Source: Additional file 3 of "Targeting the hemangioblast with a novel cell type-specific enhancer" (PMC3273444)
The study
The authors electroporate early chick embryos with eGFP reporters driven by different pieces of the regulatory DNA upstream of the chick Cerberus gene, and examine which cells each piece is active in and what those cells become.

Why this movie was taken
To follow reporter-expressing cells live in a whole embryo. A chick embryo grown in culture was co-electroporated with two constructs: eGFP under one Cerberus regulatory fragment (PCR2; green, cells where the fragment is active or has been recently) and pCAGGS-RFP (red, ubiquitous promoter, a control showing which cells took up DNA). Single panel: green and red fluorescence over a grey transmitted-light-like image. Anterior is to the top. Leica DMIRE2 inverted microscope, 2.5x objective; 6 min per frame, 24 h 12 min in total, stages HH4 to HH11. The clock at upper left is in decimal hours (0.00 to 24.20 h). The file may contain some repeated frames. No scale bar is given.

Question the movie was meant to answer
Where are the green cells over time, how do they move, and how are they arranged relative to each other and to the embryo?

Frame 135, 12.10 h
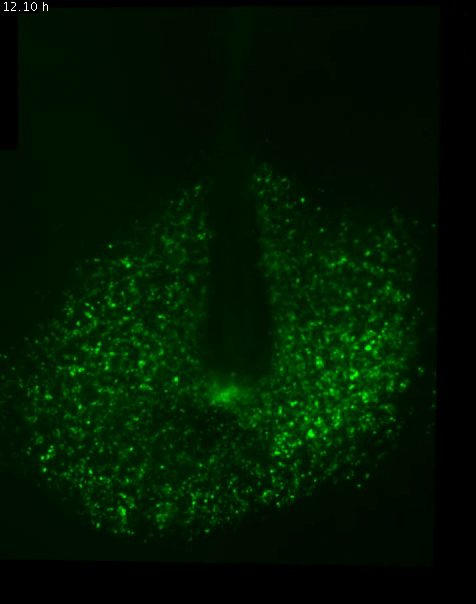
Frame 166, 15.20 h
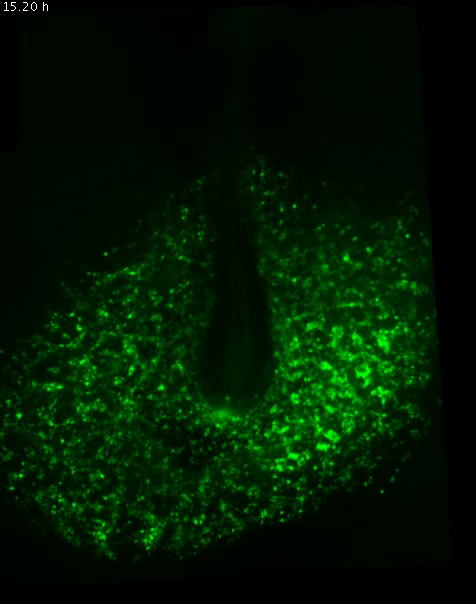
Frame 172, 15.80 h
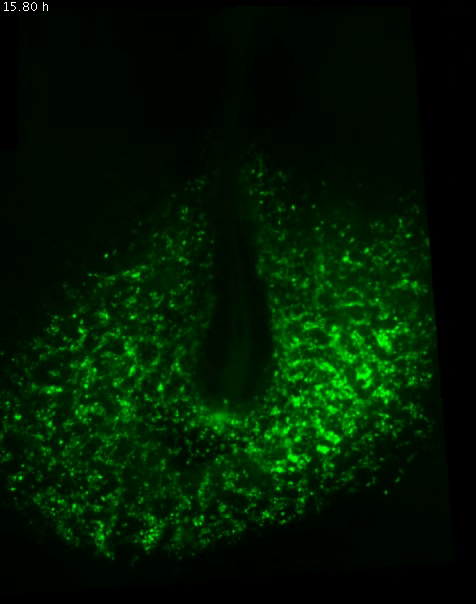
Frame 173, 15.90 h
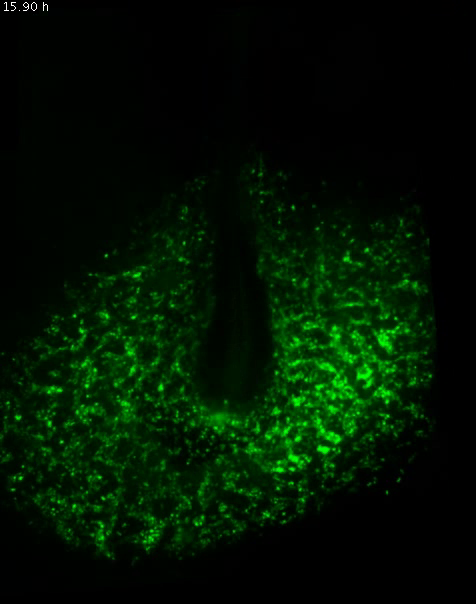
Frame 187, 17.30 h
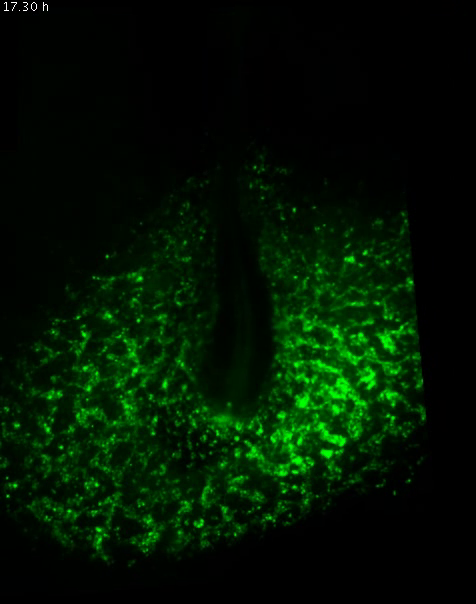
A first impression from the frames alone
Sites of the large clumps are fixed hours before clumping is obvious. Seen: at least three of the largest lateral clumps of the 13-15 h mesh trace back, sheet to sheet, to single bright points or tiny groups already at about the same places by 10-11.6 h. They keep their order relative to each other, enlarge in place, and the outermost remains recognisable to 24 h. My notes dated clumping from about 13 h, so the pattern may be laid down 2-3 h earlier. Inference: early bright cells may act as seeds that recruit neighbours, or each clump may be largely one clone. Chance is the alternative: the brightest cells simply stay easiest to follow. Known: hemangioblasts aggregate into blood islands. I know of no evidence here for pre-set sites.

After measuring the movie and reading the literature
Some blood-island clumps trace to earlier bright spots
In one chick embryo, about four in ten clumps of blood-forming cells seen at 15 hours ride with the spreading tissue from spots already among the brightest tenth at 10 hours, but about two in ten come from dim spots, and nothing here shows that bright spots draw in neighbours or are clones.

What could not be shown comes first. Whether early bright cells recruit neighbours, or a clump is a clone, is not established: the recruitment test gave no clear effect, and clones cannot be tested with one colour and unresolved cells. Neither other movie covers the aggregation stage, so everything rests on one embryo.

The first reader saw several large lateral clumps of the 13-15 h mesh trace back to bright points at 10-11.6 h. No repeated frames or jumps fall in that interval, and display scaling steps were normalised. The clumps do not stay in place: tissue carries them about 36 px in the bright wing between 10.1 and 15.1 h. Relative to the tissue, part of the pattern is kept. Of the 12 brightest clumps at 15.1 h, six were already at or above the 93rd brightness percentile at 10.1 h; three are plainly points that swell. Five others were at the 13th to 67th percentile, and three of those became bright only by about 12.1 h. The six, including the outermost, could be followed to 24 h.

Tracking can lock onto bright points and so flatter this link. I therefore retracked every clump with motion from surrounding tissue only. Then 34 of 87 clumps in the two wings trace to the brightest tenth at 10.1 h (about 9 expected), and 18 of 87 to the dimmer half. The rank score is 0.69 and 0.71, against random limits of 0.58 and 0.57; it reaches 0.87 and 0.88 by 12.1 h. With ordinary flow it is higher (0.77, 0.84), and with strongly smoothed flow nearly lost (0.64, 0.57). For the 24 h clumps it is 0.65 and 0.71 with ordinary flow. The bright wing coarsens from about 12 h, so the link precedes coarsening by about two hours, but it is graded, not a fixed map.

Rings round bright points gain slightly more than rings round dim ones, by about one standard error, with no consistent contraction. Published tracking found about one cell in eight divides over these stages, and a commentary considers clonal islands unlikely and describes recruitment.

The ordinary account suffices: cells ride in a coherent sheet, stable GFP and uneven density persist, and mild aggregation coarsens what is there. The source paper already describes aggregates at HH7 that become islands at HH9. New here is only the count of sites. Resolved, multicolour-labelled cells in several embryos are needed for the cause.

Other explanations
1. Bright cells seed and recruit neighbours (about 12%). For: the small ring excess; slight contraction round pale-wing seeds (log area -0.040 ± 0.027 against +0.042 ± 0.023). Against: none in the bright wing (+0.085 ± 0.043 against +0.050 ± 0.028); 18 of 87 clumps come from dim places.
2. Each clump is largely one clone (about 3%). Not testable here (one colour, cells unresolved). Against: PMC2080762 found about 12.5% of labelled ventral mesoderm cells divide from HH5-6 to HH9-10; PMC3247189 judges clonal islands unlikely.
3. Chance, or bright cells being easy to follow, as the whole account (about 7%). For: flow lock-on does inflate the link (0.77/0.84 falls to 0.69/0.71 without it), and 30 px smoothing nearly removes it. Against: the neighbour-only score still beats random points in both wings.
4. Display artefact (under 3%): no repeats in the interval, scaling normalised, pattern moves with tissue.

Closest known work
PMC3273444 (source, opened): nearest. Same movie; aggregates at HH7 become islands at HH9. Left as new: only the count of how many individual clumps trace to earlier bright places.
PMC3247189 (commentary, passages opened): chick island formation involves dynamic aggregation and recruitment of GFP+ cells; clonal origin unlikely. No measurement, no early sites.
PMC2080762 (opened): H2-GFP tracking of chick ventral mesoderm HH5-10, few divisions; bears on the clone idea, does not map clump sites.
PMC2939056 (passages opened): transgenic quail, labelled nuclei in extraembryonic blood islands from late HH6; endothelial cells highly motile. Early islands agree; no seed test.
PMC3176223 (abstract only, not opened): model of angioblast network coalescence.

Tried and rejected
Duplicates, jumps and saturation as the cause. Texture correlation at several scales. Flow smoothed by 15 and 30 px: lowers early memory, and at 30 px the pale-wing 10.1 h score is inside the null. Neighbour-only motion: score falls but stays above random; allowing the best point within 3 px gives 0.67 and 0.71, with 8/32 and 12/55 below the median. The random-point limit there ignores spatial correlation. A first population script stopped on a missing key and was redone. Ring-gain and local-area tests: no clear recruitment. Peak linker: good for 5 of 10 clumps only. Clonality cannot be tested.

